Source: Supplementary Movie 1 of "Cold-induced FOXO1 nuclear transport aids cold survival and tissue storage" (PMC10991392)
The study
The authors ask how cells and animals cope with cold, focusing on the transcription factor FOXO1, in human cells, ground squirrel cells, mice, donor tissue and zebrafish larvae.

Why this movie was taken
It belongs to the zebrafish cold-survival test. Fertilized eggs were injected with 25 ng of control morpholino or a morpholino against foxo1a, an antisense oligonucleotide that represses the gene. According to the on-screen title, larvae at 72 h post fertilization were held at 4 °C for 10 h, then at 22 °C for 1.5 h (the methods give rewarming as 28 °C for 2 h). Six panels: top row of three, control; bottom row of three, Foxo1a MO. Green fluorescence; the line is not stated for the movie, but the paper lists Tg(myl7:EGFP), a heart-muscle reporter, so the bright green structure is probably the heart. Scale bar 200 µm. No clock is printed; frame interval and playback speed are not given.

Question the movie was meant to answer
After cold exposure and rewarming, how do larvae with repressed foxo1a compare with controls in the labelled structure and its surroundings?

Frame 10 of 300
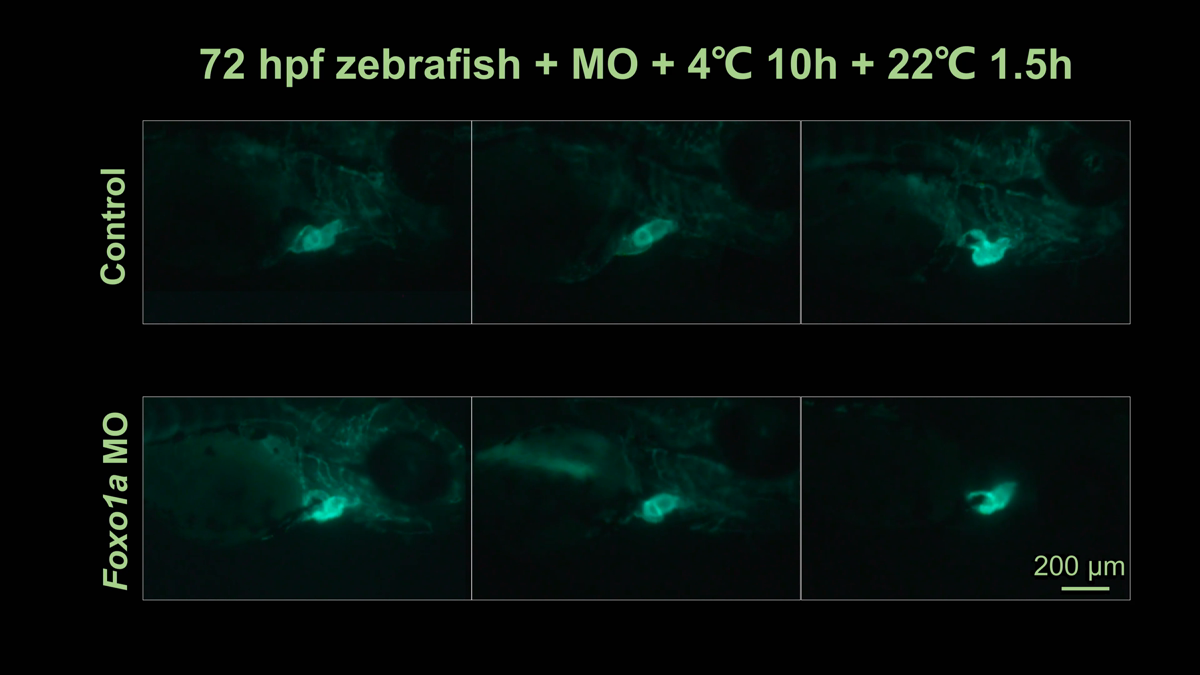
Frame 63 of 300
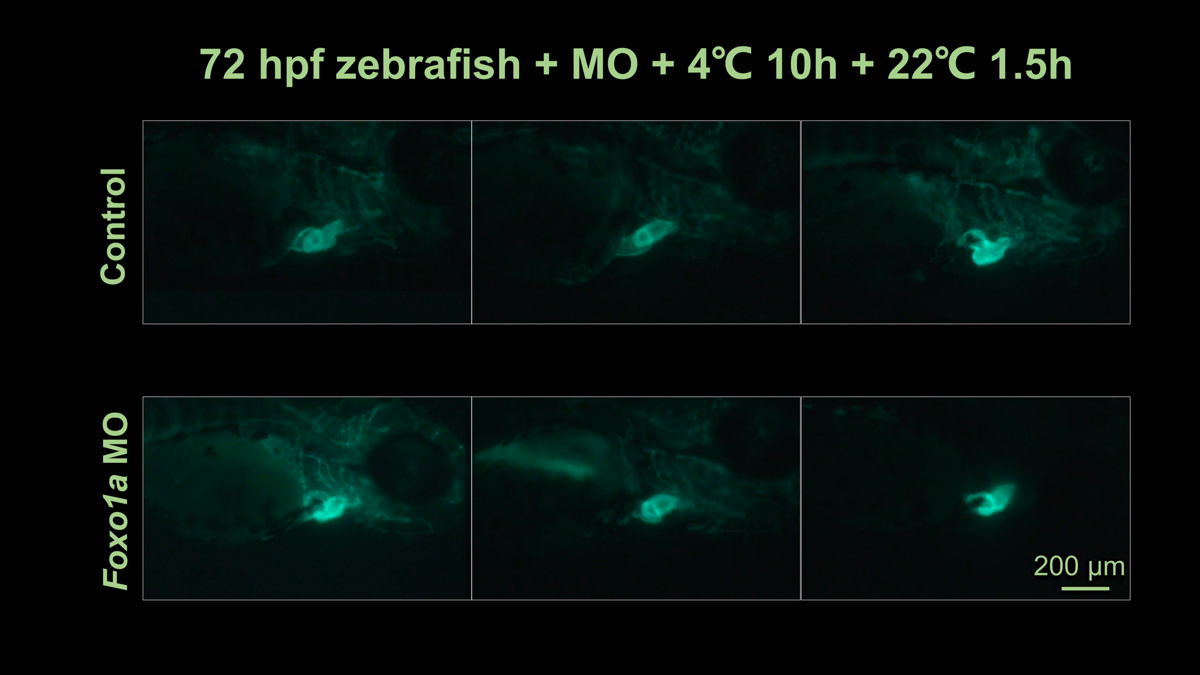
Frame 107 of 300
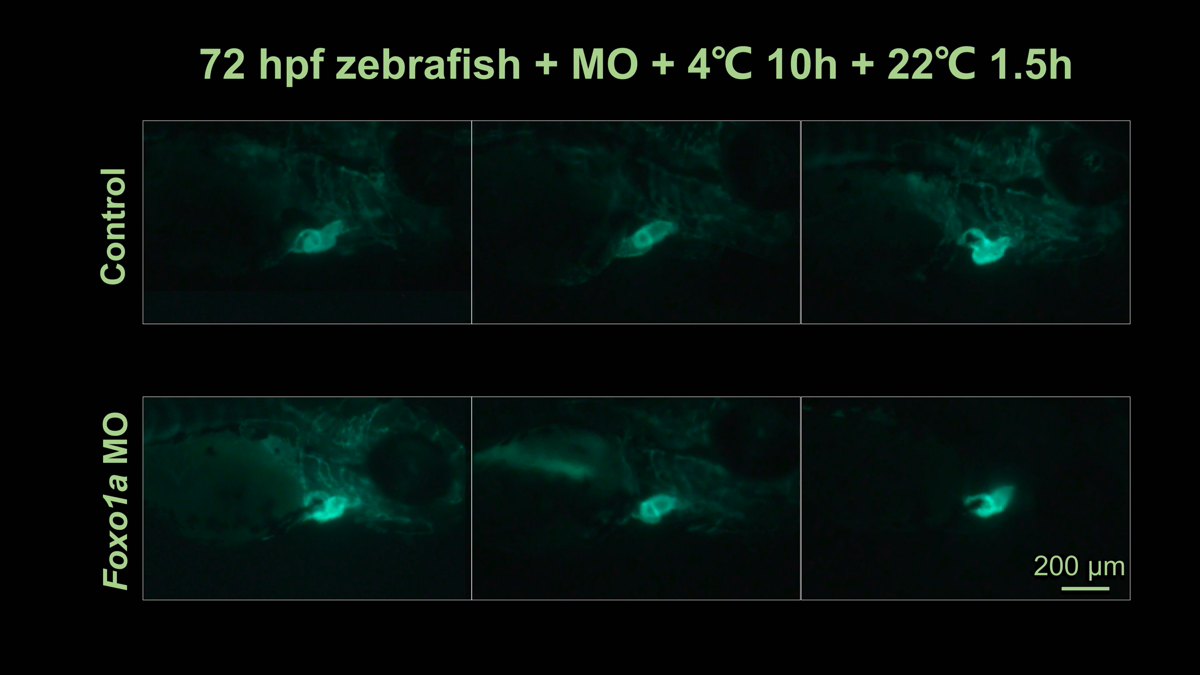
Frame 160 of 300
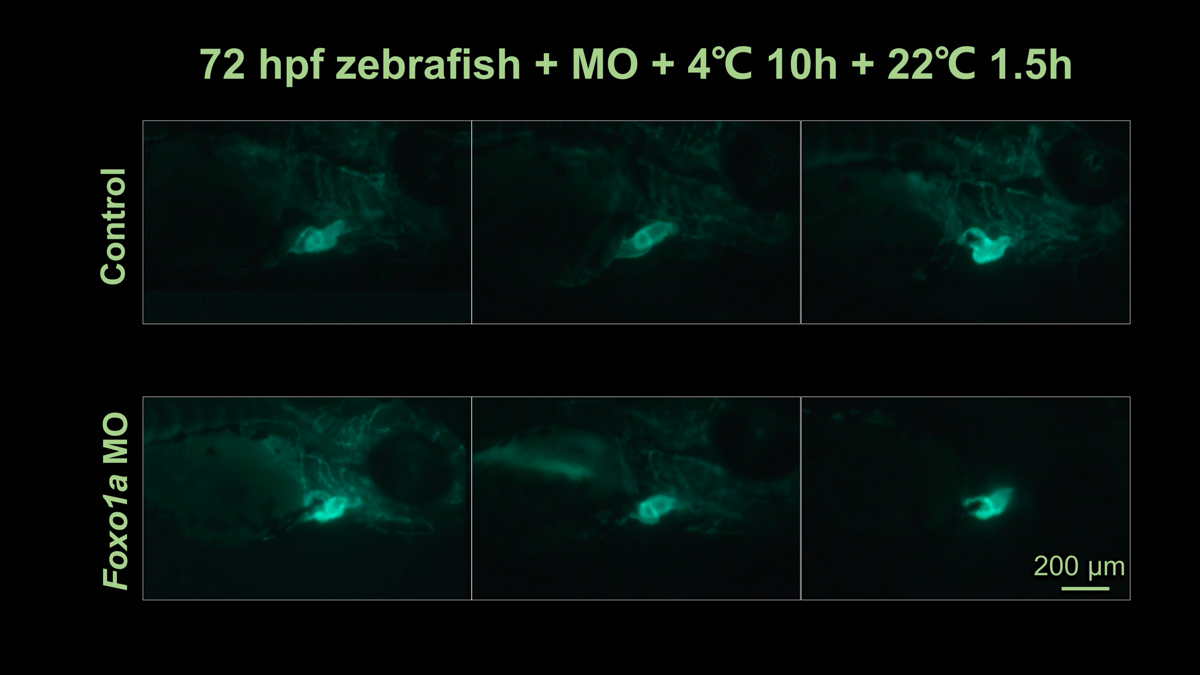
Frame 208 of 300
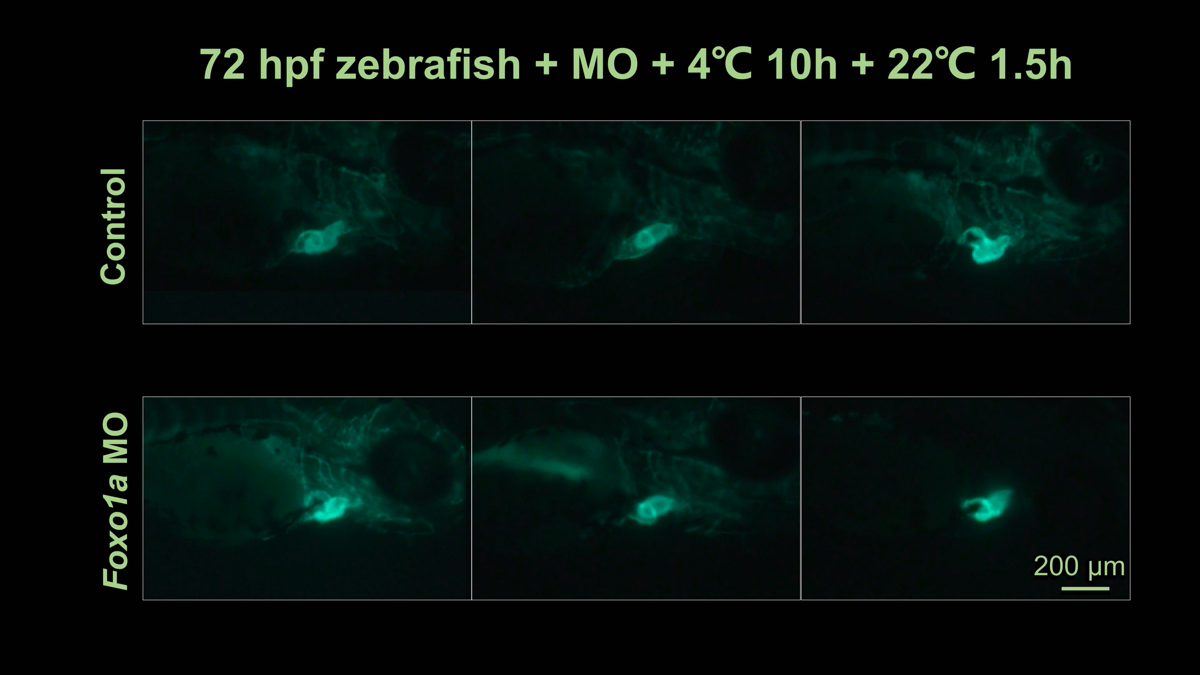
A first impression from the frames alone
After cold, foxo1a-repressed hearts keep a regular rhythm but move their walls less. Every heart repeats a regular beat, about 9 to 11 frames in controls and 11 to 12 in foxo1a larvae. The most mobile wall travels about 7 to 14 µm in controls but about 3 to 5 µm in foxo1a hearts, and neither group recovers or fades. Rhythm and stroke are therefore separated, which suggests that contraction, relaxation or filling is impaired more than pacemaking. The first control overlaps at times (near 6 µm), there are three larvae per group, and viewing angle could hide part of a stroke.

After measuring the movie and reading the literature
Cold-stressed foxo1a-repressed hearts beat, perhaps more weakly
In one movie of three control and three foxo1a-repressed zebrafish larvae after cold, all six hearts kept beating; only one of the three repressed hearts moved less than every control on every motion measure, and no uncooled larvae were filmed.

The tests that would decide this finding cannot be run: no uncooled larvae were filmed, there is one movie, and chamber volume is not measurable. What follows concerns six larvae only.

Do the hearts keep rhythm? All six beat periodically, at 9.1-10.9 movie frames in controls and 10.5-11.9 in morphants. Two of three morphants fall within the control range and the groups do not differ (p = 0.3). Phase wander is 2-3% of a beat. But only about three or four distinct images fall in each beat, no clock is given, and a shared capture rate was not established. Continued beating is seen; normal pacemaking is not tested.

Do morphant walls move less? Evidence against comes first. In 60-frame blocks the weakest control (5.1-6.6 µm) overlaps the second morphant (3.1-5.9) and the third (5.1-7.8). The third morphant exceeds that control on block means, with or without division by heart size, in phase-folded averages and after equal blurring. Area change does not separate the groups.

For the claim, one morphant of three is below every control on every displacement measure. Over the whole movie, two of three are below all controls and the third ties. After bulk motion is removed, leaving mostly deformation, three of three are lower: 2.7, 4.6 and 3.7 µm against 6.2, 7.2 and 5.1, with p = 0.1, the smallest possible with three per group. The method recovered a synthetic warp in every heart and had a low null, so small motion is not simply missed.

Why might it be smaller? Viewing angle and larva choice remain about as likely as biology; investigators were not blinded. If biological, weak contraction, poor filling, edema, delay or morpholino toxicity would look alike. Neither cold nor foxo1a can be named as cause.

The source paper shows edema, curvature and normal/abnormal/dead fractions, not heartbeat or stroke. An uncooled morphant appears only as one outwardly normal still image. The nearest opened paper, PMC8001686, reports slower hearts and enlarged pericardial cavities in cold-exposed larvae, malformed hearts that still beat, and greater cold sensitivity under a Foxo1 inhibitor. What remains new is only a possible smaller stroke in foxo1a morphants.

Verdict: partly confirmed, firmly in one of three morphants; the mechanism cannot be told. It is a modest prompt for a blinded fractional-shortening study.

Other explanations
1) Viewing angle, chamber in view, choice of larvae and between-larva variation, with no group effect: about 42%. For: no displacement measure goes beyond p = 0.1, the floor for 3 against 3; C1 overlaps M2 and M3; hearts are posed differently; investigators were not blinded to allocation. Against: the by-eye similar views C3 and M1 differ about threefold, 10.3 against 3.7 µm, and bulk-removed motion orders all six.
2) A real foxo1a-dependent failure of contraction or relaxation after cold, with pacemaking spared (the first reader's reading): about 8%. For: 6 of 6 hearts beat at similar movie-frame periods. Missing: every control that would tie it to cold, to foxo1a, or to contraction rather than filling.
3) Focus, brightness or sampling as the main cause: about 5%. For: few distinct images per beat, and the image-hold interval fits differ among panels, though weakly. Against: synthetic motion is recovered in every heart, and blur matching keeps M1 and M2 below the controls.

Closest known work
Nearest, opened at matching passages: PMC8001686. Zebrafish larvae at 10 °C have enlarged pericardial cavity, slower heartbeat and, when badly damaged, malformed hearts without red cells that still beat; the Foxo1 inhibitor AS1842856 significantly sensitized larvae to cold. Same: larval cold injury, persistent beating, Foxo1 protective. Differs: no wall-motion measure under Foxo1 inhibition in the passages read. Left as new: only a possible smaller wall stroke in foxo1a morphants after cold, unproven here.
PMC4701665 (opened at matching passages): in adult zebrafish, temperature changes heart rate (78 to 162 bpm from 18 to 28 °C) while stroke volume hardly changes. Same: rate and stroke can separate. Differs: adult, no 4 °C, no foxo1a.
PMC7242347 and PMC4363661 (abstracts only): FoxO1 in mouse cardiomyocyte growth, and PDK1-Foxo1 control of the cardiac sodium current. Differ: mouse, no cold.
Searches found no direct precedent in open titles and abstracts.

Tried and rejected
My earlier wording that M1 and M2 are both below every control: narrowed, since M2 overlaps C1 in blocks and thirds. Dividing by heart size: does not rescue the raw measure. A group slowing of the beat: rejected. Drift: present (M3 about 12 px, M2 about 7 px), removed before the main measure. Looping: no exact repeat at any lag. Bleaching: crop brightness changes about 3% or less. Insensitive method: rejected by the synthetic warp and low null. Defocus as sole cause: M1 is about as sharp as C1 and C2, though less than C3. Fractional area: not usable at this resolution. A common capture clock: not established.

